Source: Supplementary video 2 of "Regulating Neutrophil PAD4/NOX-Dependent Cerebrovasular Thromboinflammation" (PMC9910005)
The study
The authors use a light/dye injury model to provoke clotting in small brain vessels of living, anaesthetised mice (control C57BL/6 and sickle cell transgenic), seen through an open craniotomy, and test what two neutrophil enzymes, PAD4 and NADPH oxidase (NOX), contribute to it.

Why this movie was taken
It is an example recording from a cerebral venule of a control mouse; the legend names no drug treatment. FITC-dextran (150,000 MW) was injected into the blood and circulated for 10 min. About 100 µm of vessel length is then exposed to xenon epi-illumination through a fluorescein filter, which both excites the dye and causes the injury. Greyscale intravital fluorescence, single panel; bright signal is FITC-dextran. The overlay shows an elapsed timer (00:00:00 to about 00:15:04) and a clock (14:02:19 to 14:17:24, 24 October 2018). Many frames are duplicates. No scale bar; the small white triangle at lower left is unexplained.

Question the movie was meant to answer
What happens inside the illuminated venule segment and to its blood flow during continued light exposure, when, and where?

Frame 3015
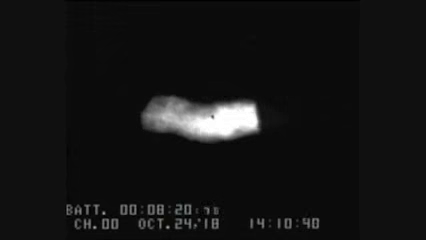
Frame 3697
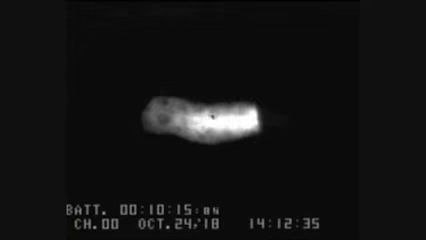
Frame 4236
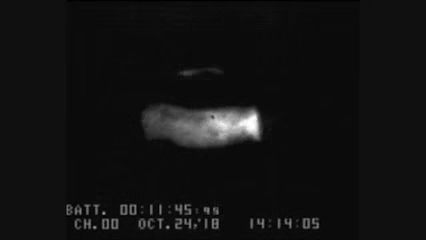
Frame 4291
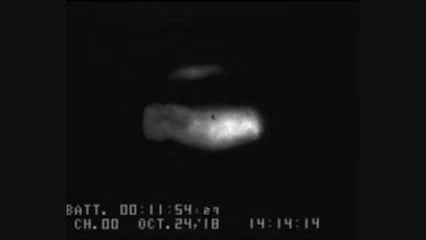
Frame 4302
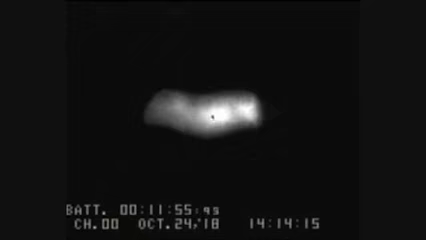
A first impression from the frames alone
Core and wall contents move at nearly the same slow speed, as if the blood column slides like a soft plug. Seen (earlier notes, with frames 3261 and 3416 in the sheets): between about 8:53 and 9:33 a dark region sweeps about 35 µm at 0.8–0.9 µm/s in the core as well as along the wall, and a bright tongue follows it. Established: liquid blood in an open venule moves fastest at the axis and near zero at the wall, and far faster than this. Inference: near-equal speed across the width suggests a loose gel of platelets, red cells or fibrin slipping past the injured wall, so flow may fail through creeping solidification of the whole column. Depth blur in wide-field imaging could also flatten the apparent profile.

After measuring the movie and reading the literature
Clotting venule contents creep; plug sliding unproven
In one clotting mouse brain venule the contents creep downstream at roughly one micrometre per second, but whether they move as a single sliding plug cannot be decided, because the upper side lagged clearly in only 2 of 10 time windows and blur hides what happens at the wall.

The first reader proposed that, shortly before this venule stops flowing, its contents slide as one soft plug. Three tests that this needs cannot be run here: speed at the wall itself, because the vessel edge is blurred over 6-7 px of a 36 px width; fast cells between the slow features, because frames are 1.67 s apart; and what the material is, because only dextran is labelled.

What is seen is slow creep. Wall-following kymographs show features moving downstream in frames 3208-3440 at 0.84-1.14 px/s between depth 0.4 and 0.9, roughly 0.7-1.0 µm/s. This agrees with the reader and is well above wall drift of 0.07-0.10 px/s and the shuffled null.

Whether the speed is equal across the width is unsettled. Pooling the period, the upper band moves at about half the lower-core speed, a gap of 0.60 px/s (5-95% 0.18-1.02). The gap survives three filter widths, although at the widest it is borderline, and a simulated plug with static flickering texture did not reproduce it in 12 trials at each strength. But it is not steady. Across ten windows of 250 frames the lower core is clearly faster in two, slower in one and undecided in seven. The mid band is slower than the upper band in five of ten. In the early half of the finding the bands do not differ; in the late half the gap is large but not significant. Nor does it hold separately in either axial part. So I withdraw the claim that the upper side consistently lags, and equally cannot confirm a plug.

Other movies do not decide it. Creep is clear in two of three. The STM venule is sheared with slow outer bands in one of five windows and flat inside in another; the STM arteriole has one flat window with drift unmeasured; the control arteriole core is saturated.

The most economical reading, by inference, is slow residual flow with a blunt, changing profile through a partly thrombosed venule. A gel sliding as a unit for part of the time remains possible, about one in ten.

The paper reports onset and cessation only, with this movie's cessation still at 13:50, and its supplement adds nothing on motion. Blunt flow from red cell aggregation is known. What is left as new is a creep speed in one venule, a modest addition. Full-rate video with labelled red cells, platelets and fibrin under optical sectioning would settle it.

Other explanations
1. Whole column sliding as a soft gel (reader's reading), about 12%. For: early half near-equal across bands, low-edge difference not significant; flat interiors in parts of both STM movies. Against: pooled upper lag, windows 2800-3050 and 3300-3550. Wall slip untestable.
2. Blunted flow of aggregated liquid blood, no-slip wall hidden by blur, about 30%. For: flat interior, edge blur of 6-7 px, known behaviour. Against: does not by itself give the upper-lower asymmetry of two windows.
3. Tissue drift or focus change as the whole cause, about 3%: drift is 0.07-0.10 px/s in the finding, though 0.31 px/s in 3550-3800.
4. Aliased fast flow between the features: not excluded, and compatible with 1 or 2.

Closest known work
Nearest opened: PMC4065105 (passages): red cell aggregation gives blunted, plug-like flow in the channel centre, and it cites in-vivo venule work. Same: blunt interior profile. Differs: microchannel, no thrombosis.
PMC7697101 (opened, passages): same light/dye model in cerebral vessels of C57BL/6 and STM mice, onset and cessation times; no motion of contents in the passages read.
PMC11632657 (opened, passages): gelation in drying blood droplets starts as a ring and moves inward; analogy only.
PMC8929553, PMC4561902: not opened.
Left as new: a measured creep speed of about 1 µm/s before cessation in one light/dye venule. Eight title/abstract searches found no whole-column sliding.

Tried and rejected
My first submission said the upper wall material lags and the plug reading is not supported. The window count in a check (2 of 10 clear, 1 opposite, 7 undecided) does not carry that, so the verdict is now cannot tell. First kymographs clipped the upper wall, refitted in a check. First STM venule profile cut off the upper half, replaced by a check. Residual test for fast flow not decisive. Profile speeds after frame 4200 are mostly too weakly correlated to use, except near-zero values at 5200-5400. The right-hand core is saturated and not measured.

